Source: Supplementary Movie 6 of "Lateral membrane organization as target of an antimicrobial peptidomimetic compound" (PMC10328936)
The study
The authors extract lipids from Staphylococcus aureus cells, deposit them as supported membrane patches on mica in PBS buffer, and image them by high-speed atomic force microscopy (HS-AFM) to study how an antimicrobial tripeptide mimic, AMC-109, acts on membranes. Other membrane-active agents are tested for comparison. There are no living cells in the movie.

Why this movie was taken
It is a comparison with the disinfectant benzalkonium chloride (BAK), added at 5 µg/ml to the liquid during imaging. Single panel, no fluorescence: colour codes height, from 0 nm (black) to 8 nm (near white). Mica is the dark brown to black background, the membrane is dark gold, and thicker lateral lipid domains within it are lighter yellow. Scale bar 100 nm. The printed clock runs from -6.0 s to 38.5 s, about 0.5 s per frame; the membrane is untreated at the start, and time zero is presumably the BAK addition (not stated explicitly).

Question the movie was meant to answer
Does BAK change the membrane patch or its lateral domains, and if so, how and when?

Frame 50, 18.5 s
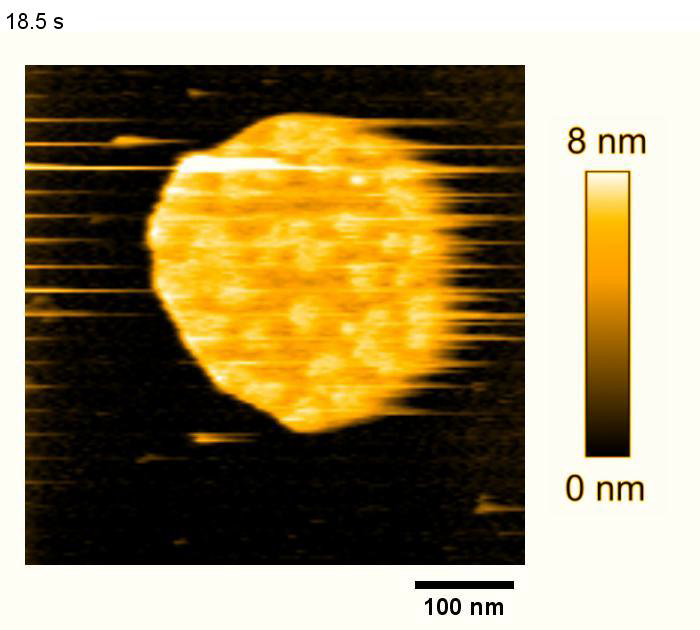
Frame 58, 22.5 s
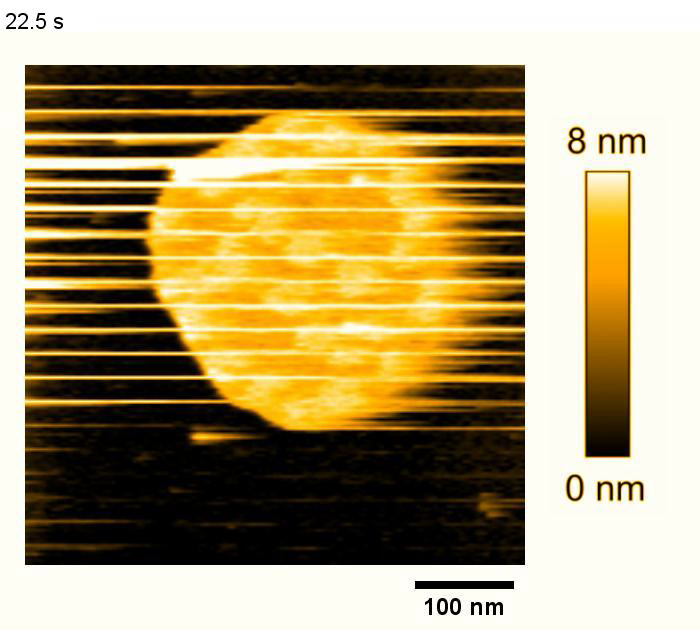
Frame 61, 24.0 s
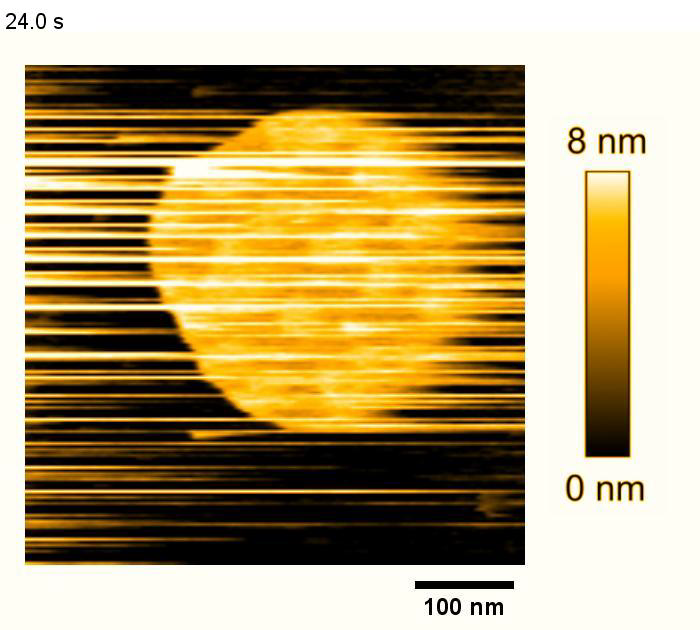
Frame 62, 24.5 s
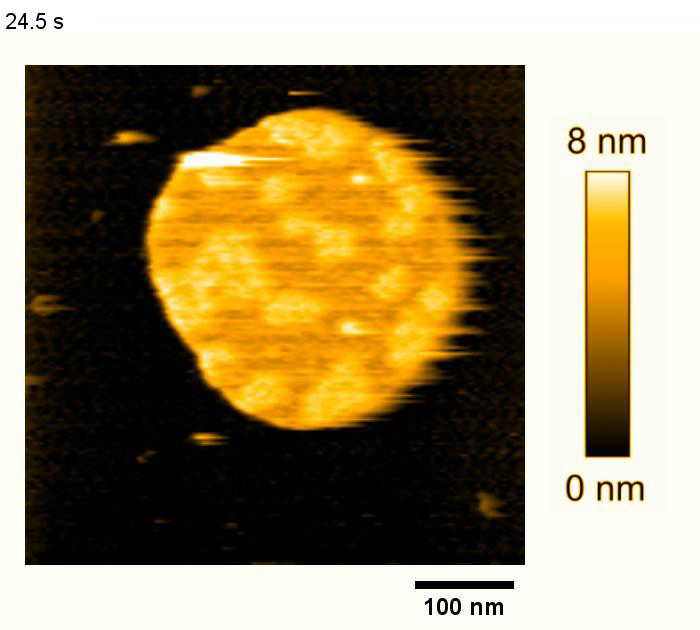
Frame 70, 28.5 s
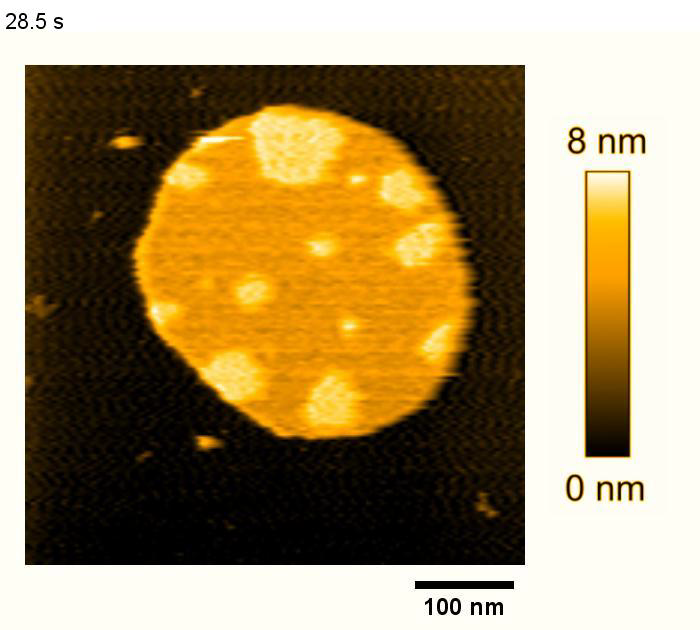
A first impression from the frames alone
Tip-sample interaction changes abruptly just before domain loss: a possible force confound or a marker of BAK arrival. Seen: streaks across mica and membrane build up from about 18 s, become regularly spaced at 22.5-23.0 s, and are gone at 24.5 s. The trailing edge, ragged throughout most of the earlier movie, becomes sharp by about 27.0 s. Domain loss, spreading and the lower thin-phase reading begin in the same few seconds. Inference: either the operator changed setpoint or gain and the tip now presses harder, or BAK reached the tip and mica and altered adhesion or charge. The first could contribute to apparent thinning and even to domain loss. The second would give an independent time stamp for BAK arrival and explain the apparent 25 s delay. Neither is settled by the notes.

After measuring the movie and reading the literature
Probe regained grip just as domains began dissolving
In one movie, the scanning probe lost and then regained steady contact shortly before lipid domains dissolved; this is most likely an instrument effect that blurs the timing and height readings, and it is probably not, though untested, the cause of the dissolution.

What cannot be tested comes first. There is no log of setpoint or gain, no buffer-only injection, no unscanned BAK patch and no second BAK movie. Everything below rests on one movie with one clearing event, so cause is inferred.

The first reader's observation holds. Streaks on bare mica reach 32-40% of rows in 4 of 4 frames at 22.5-24.0 s and are gone at 24.5 s. The trailing edge of the lipid patch shortens from 50 to 11 nm by 27.0 s while the leading edge stays near 6-7 nm. That asymmetry is what a tip does when it flies off downhill steps because its setpoint is close to its free amplitude; the paper's settings leave little margin. Frames across the clearing are continuous.

Two details change its meaning. The regular spacing is the best period in 12 of 12 frames at 18.5-24.0 s, but also in 6 of 11 frames before BAK. And a clean spell at 3.0-7.0 s followed by a burst at 7.5-8.0 s had no matching domain loss. Drift and recovery of tip contact is the simplest account (about 75%). Against it, no streaking before BAK was as severe, so a BAK effect on tip or mica remains possible (about 12%).

Did the tip dissolve the domains? Probably not (about 80%). Only 1 of 2 sharpenings of tracking was followed by loss. Loss and spreading go on from 27 to 38 s at steady tail length. One membrane entering from outside the field, 1 of 1 readable, was flat when legible, though its earlier state was not seen. AMC-109 domains in Movie 2 dissolve at sharp edges, but that is another drug. Against: tails after 26.5 s are shorter than in the early clean spell, domain fraction leaves its early range (0.33-0.52) only at about 27.5 s (0.29), and debris tails trend shorter too. Higher force as a contributor is not excluded.

Height readings deserve most caution. The thin phase reads 4.53 nm at 7.0 s and 5.12 nm at 7.5 s as tracking worsens, although 8.0 and 24.0 s break the pattern. It falls 0.3-0.5 nm in one frame at 26.5 s; whether domains fall with it depends on the method. Further lowering to 3.5 nm occurs with steady tracking and may be real.

The paper does not discuss this. Fig. 6 pairs a ragged untreated frame with clean treated ones. This is an instrument caveat for timing and thickness in this movie, not a finding about BAK.

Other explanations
1. BAK reached tip or mica and changed adhesion, charge or amplitude, so the streaks time its arrival (about 12%). FOR: sustained build-up and the worst streaking occur only after BAK; clearing precedes domain decline by about 1-3 s; BAK is cationic and mica anionic (established); Movie 2 also looks streakier after an injection (row noise 4.3 in frame 481 v 1.6-3.3 in most others). AGAINST: long tails, streaks and the same period exist before BAK; clean spell then burst at 3-8 s with no domain change. Untested: buffer-only injection.
2. Higher tip force caused or accelerated domain loss (about 15%; a separate question from 1, so figures do not add). FOR: timing; tails after 26.5 s shorter than at any earlier readable time. AGAINST: loss continues with no further change in tail; AMC-109 domains dissolve over minutes at sharp edges (another drug); flat second membrane (1 of 1). Untested: force change without BAK, unscanned patch.
3. Better tracking revealed a loss that had begun under the streaks (about 15% as contributor). FOR: smear inflates domain area, and 0.48-0.72 at 18-24 s is unreliable. AGAINST: first clear frame 0.47, within the 3-7 s range and near frames with similar tails (0.42-0.48 at 9.0, 9.5 and 11.0 s).
4. Splice or display rescaling (under 5% for the clearing): correlation across it is normal. Frame-by-frame display shifts that clip mica are real and limit height readings.
5. Edge sharpening is a membrane change (contributor only): the membrane does get lower, which shortens tails; but bare-mica streaks changed too.

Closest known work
Nearest opened: PMC11821051, parachuting in dynamic AFM. Same: setpoint close to free amplitude gives weak feedback and artefacts at falling edges. Differs: rigid calibration grids, no membranes or drug. What is left as new is only that this artefact, and its clearing, falls next to domain loss in this one BAK movie. PMC10328936 (source, opened): reports domain dissolution by BAK and AMC-109, not the tip-state change. Abstract only: PMC3354338 (parachuting scan control); PMC7496922 (HS-AFM tip can disturb weak binding). Searches on BAK or surfactants with bilayers and mica gave nothing closer.

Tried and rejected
Early membrane retraction: the lower-left edge seemed to move about 20 px at 14-18.5 s, but debris drift (about 9 px right, 3-7 px up by 18.5 s, relative to 6.5 s) explains most of it on that sloping edge. Feedback ringing on mica: a check suggested a 14-16 nm ripple stronger after 26.5 s, which would support a gain or force change, but the unclipped-window version was inconsistent between windows; unresolved and not used. Fixed-box domain measure included mica and was replaced. Correlation across the injection (0.30) is uninterpretable because the patch shifted. Movie 2 row noise is confounded by display shifts and used only as a hint. Withdrawn from my first draft: that domains and thin phase certainly fall together at 26.5 s, since a check heights show almost no domain fall; and that the second membrane is thin, since its 4.1-4.3 nm median is not mica-corrected and is slightly above the main patch.

